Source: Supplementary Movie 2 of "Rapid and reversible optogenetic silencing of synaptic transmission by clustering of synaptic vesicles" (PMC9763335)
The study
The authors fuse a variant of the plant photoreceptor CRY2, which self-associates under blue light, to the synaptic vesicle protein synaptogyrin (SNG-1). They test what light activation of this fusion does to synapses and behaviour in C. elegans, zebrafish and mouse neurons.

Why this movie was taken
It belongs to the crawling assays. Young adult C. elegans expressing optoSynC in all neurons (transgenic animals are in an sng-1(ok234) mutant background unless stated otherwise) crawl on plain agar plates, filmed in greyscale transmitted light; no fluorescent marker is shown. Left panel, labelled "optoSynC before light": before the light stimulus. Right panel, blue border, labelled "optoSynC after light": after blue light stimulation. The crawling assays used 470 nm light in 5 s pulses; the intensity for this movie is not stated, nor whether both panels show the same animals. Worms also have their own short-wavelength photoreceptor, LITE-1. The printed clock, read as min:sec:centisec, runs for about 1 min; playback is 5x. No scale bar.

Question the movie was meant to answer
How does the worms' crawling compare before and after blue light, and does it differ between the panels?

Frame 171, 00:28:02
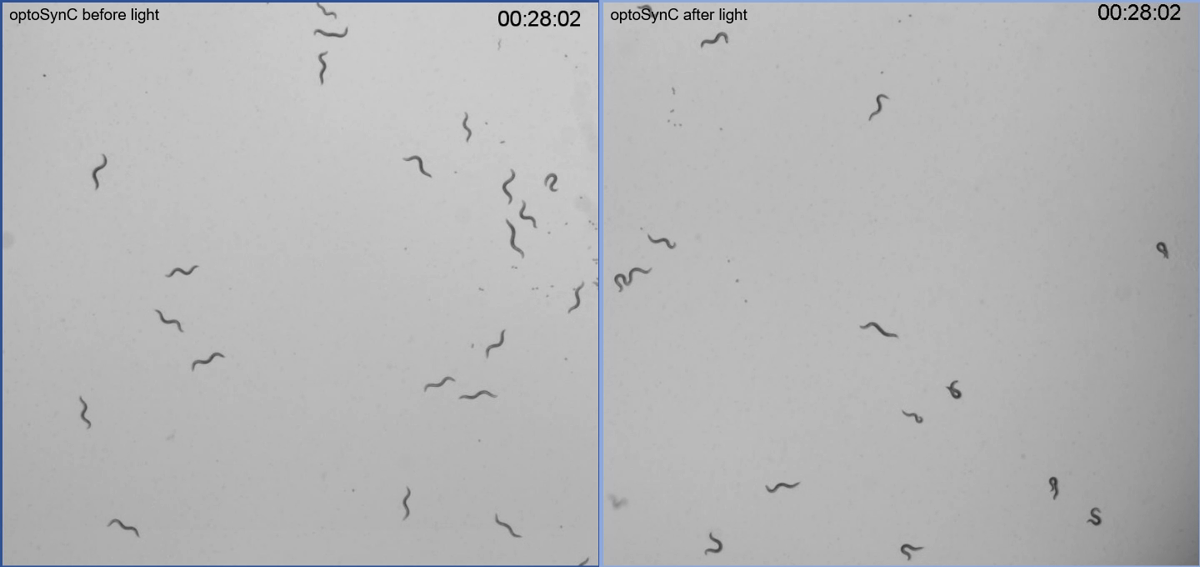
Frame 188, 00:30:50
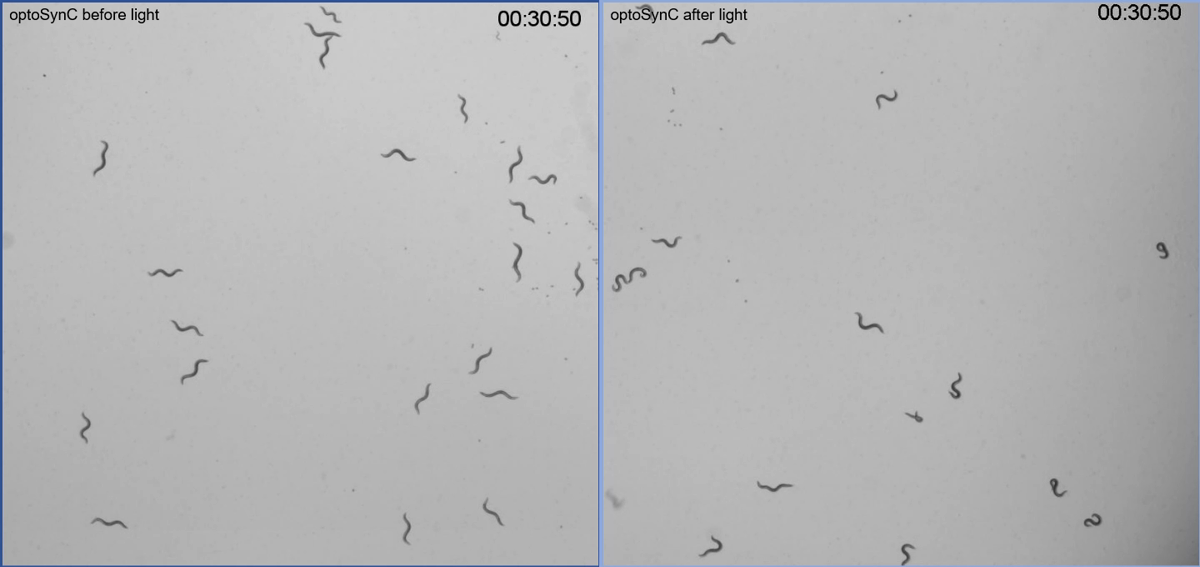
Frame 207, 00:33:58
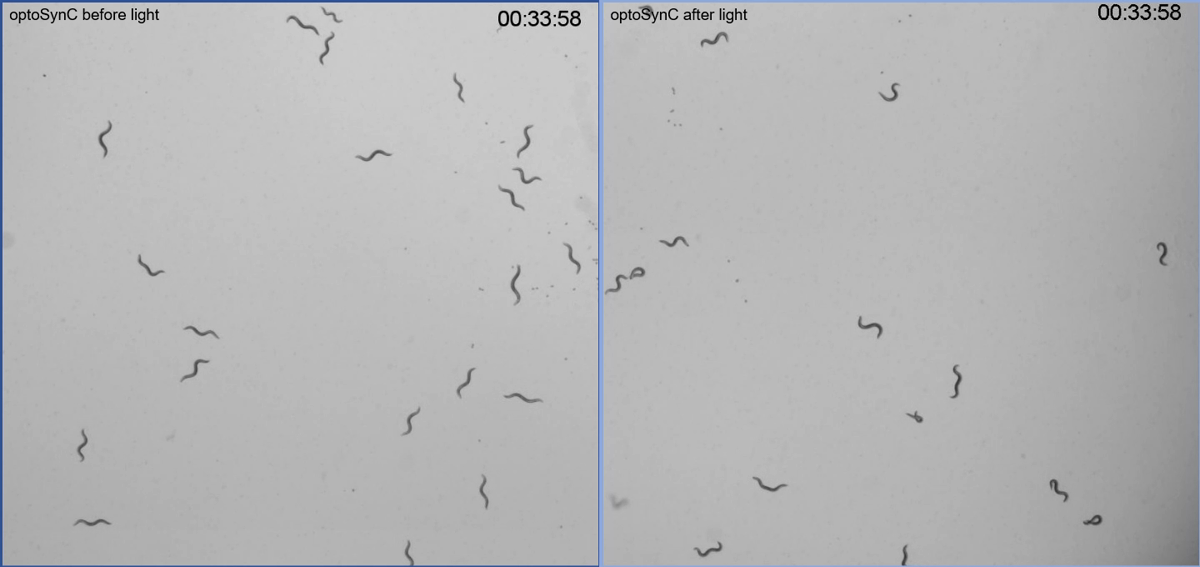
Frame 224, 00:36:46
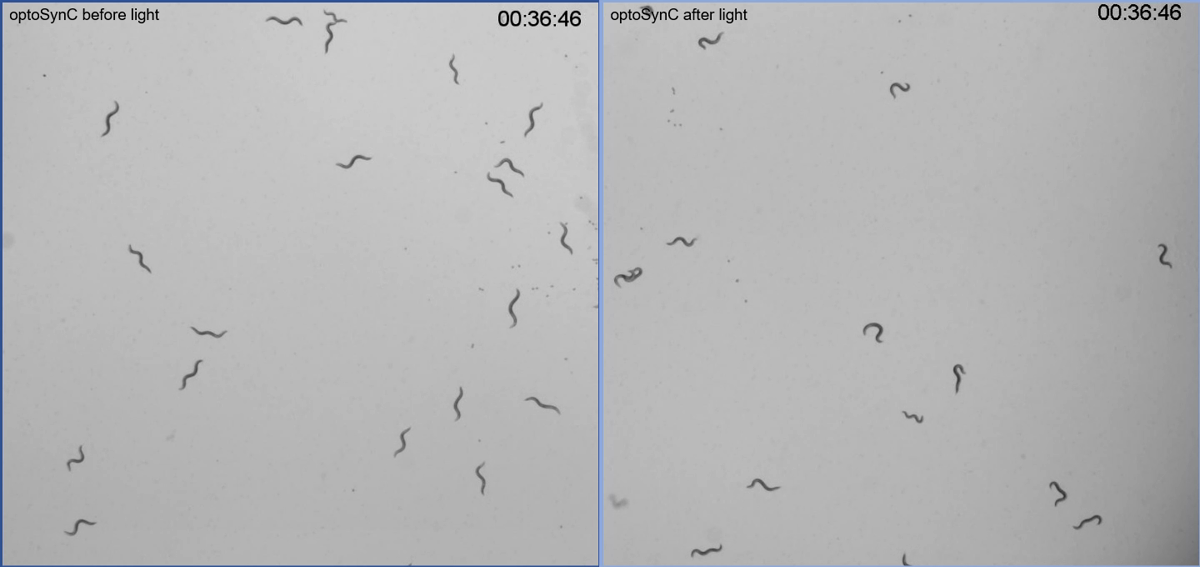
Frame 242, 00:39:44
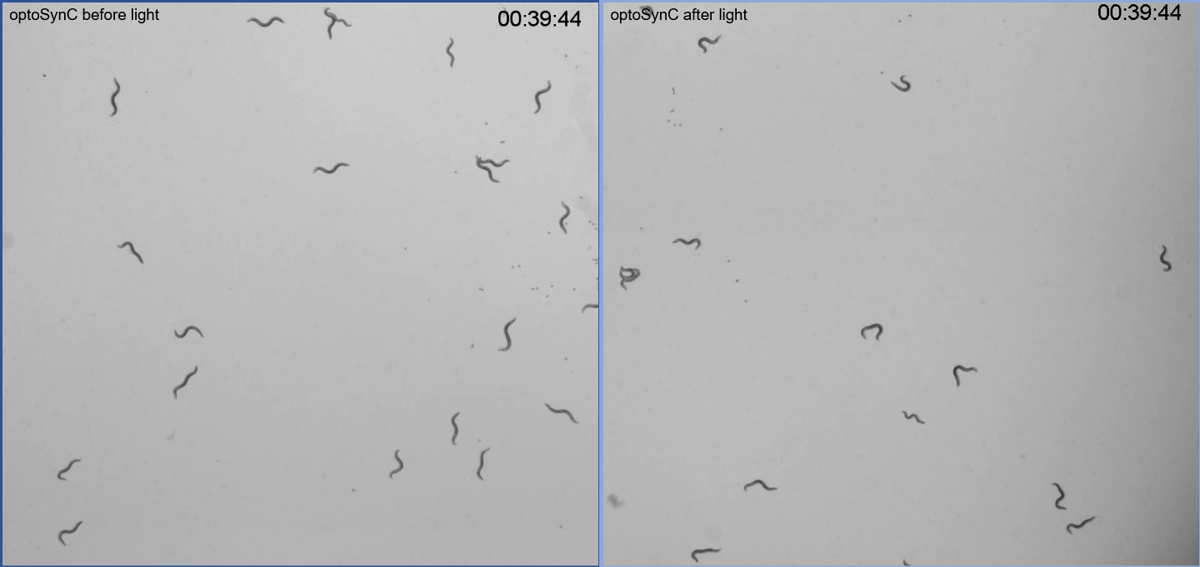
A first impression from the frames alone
Some coils may be reorientation turns played in slow motion. Seen in frames: this worm drifts one way until about 28 s, moves back the other way until about 39 s, closes into a ring at about 40-43 s, then opens into an S and makes some of its steadiest progress, away from the other worms, until 60 s. Established knowledge: C. elegans normally reorients by reversal, deep turn and renewed forward travel; an unstimulated worm does this from about 52 to 60 s. Inference: premotor sequencing may survive light while each step is stretched. Some coils would then be completed turns rather than failed relaxation. The central worm also changes direction between its coils.

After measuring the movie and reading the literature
Some coils after light are about-turns
After light dampened their synapses, at least some worms that look coiled are in the middle of the ordinary about-turn (back up, curl, leave in a new direction), performed with slower body movement, so a coil is not always a failure to relax.

A crawling C. elegans changes direction by backing up, curling and leaving head-first. The first reader proposed that some coils after optoSynC activation are this manoeuvre in slow motion. Two weaknesses come first. Lengthening of each step is not shown, and the group link between reversals and coils is modest. No lite-1 or non-transgenic film and no neural recording exists here, so cause is untested.

The focus worm is clear. It crawls forward until about 28 s apart from one brief interruption, travels tail-first to 39 s, closes into a ring for 3.1 s and leaves on a heading 129 degrees from the original. Frame by frame, the head slides over the tail and leads the exit. The proposed refutation, no reversal before the ring, is not met. The final run is not this worm's fastest.

For the group, 22 coil episodes were detected but only 9, in 7 worms, could be scored. A reversal came within 6 s before 5 of 9, against 2.66 by chance (p 0.055); by worm, 5 of 7 (p 0.016). At 3 s and 8 s the coil counts are 5 and 6 of 9 (p 0.019 and 0.022). Orientation was partly set by hand, so the test is not blind. Three coils had no preceding reversal in any window: R2, R6 and R12's first. R2 did not even change heading. Coils are therefore mixed, and I do not claim that most are turns. A before-light worm makes the same reversal, ring and exit.

Movement is slower: forward 0.20 to 0.08 body lengths/s, reversal 0.21 to 0.11 (p 0.017 by worm), undulation roughly 0.38 to 0.12 Hz. Reversal duration does not differ detectably (4.5 versus 3.5 s, p 0.56), and the focus turn of about 5 s fits the 6-7 s reported for unmanipulated worms. Some rings last 8-10 s, so uncurling may be delayed in some animals.

The source paper reports this experiment only as speed (Fig. 2); Fig. 1 and the supplementary legends add swimming but no reversal, turn or coil scoring. The nearest paper opened, PMC5030097, already establishes coils as turns in unmanipulated worms; PMC7986531 establishes slowing in both directions without GABA release. What remains new is the sequence appearing after partial pan-neuronal vesicle clustering, in 5 of 9 coils from one movie.

After-light worms also spend more time in reverse (46.7 of 365 s versus 19.2 of 831 s), which could be photophobic. Blind scoring of posture states in optoSynC, optoSynC; lite-1 and light-dead animals would decide.

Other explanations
1. Hyper-bending or failed uncurling without a turn sequence: supported by 3 of 9 scorable coils with no reversal in 8 s, R2's unchanged heading, and long closed rings in R3 (10.2 s) and R11 (7.7 s). Against in R1, R5, R9, R12@187. Likely for a minority of scorable coils; unknown for the 13 unscored. About 35% as the main source of all coils.
2. Normal turn with delayed uncurling: rings of 3-10 s in R3, R9, R12 versus 2.3 s in L6; against, R5 1.6-2.1 s and R1 3.1 s. About 40%, compatible with the main reading.
3. LITE-1 or other photophobic reversals: time in reverse is 46.7 of 365 s after light versus 19.2 of 831 s before. Light timing in the panel is unknown and no lite-1 movie exists; cannot be separated.
4. Head-tail swap or splice: unlikely for R1. Remains possible after the coil in R3 and R12, where the profile is ambiguous.
5. Chance pairing: p 0.016-0.055 at 6 s. The orientation of some segments was set by hand with the sequence already in view, so this test is not blind.
6. Different animals, density or adaptation between panels: not excluded.

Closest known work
Nearest: PMC5030097 (opened): coils of unmanipulated worms are omega and delta turns; the escape runs pause, reversal, turn, forward. Same sequence and same meaning of a coil. Left as new: seeing it after pan-neuronal vesicle clustering, at slower movement.
PMC3614513 (opened): touch-evoked reversal then omega turn, likelier after long reversals; tyramine mechanism, no global silencing.
PMC7986531 (opened): loss of GABA transmission lowers undulation frequency and speed in both directions; already covers slowing without loss of alternation. The passages read did not score reversal-turn order.
PMC13246447 and PMC4653917 (abstracts only): reversal-turn sequences in other settings.
PMC9763335 (source, read in passages): speed only.

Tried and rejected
Stretching of reversals: suggested by R1 and R12 (11-12 s), not significant overall; L6's two before-light bouts also span ~10 s.
Selective sparing of reversals: R9 is faster backward than forward, but R1, R12 and R14 show little difference and several before-light worms also back up slightly faster. Rejected.
An earlier per-worm reversal speed test gave p 0.15 (it included short bouts and L12, whose head call was doubtful). A check used a hand-picked set of before-light worms (p 0.0016). A check replaced both with one rule for all tracks (p 0.0027 by bout, 0.017 by worm).
The earlier coil count (5 of 8, p 0.025) omitted R12@99; corrected to 5 of 9, p 0.055.
Movie 1 as a repeat: not comparable.

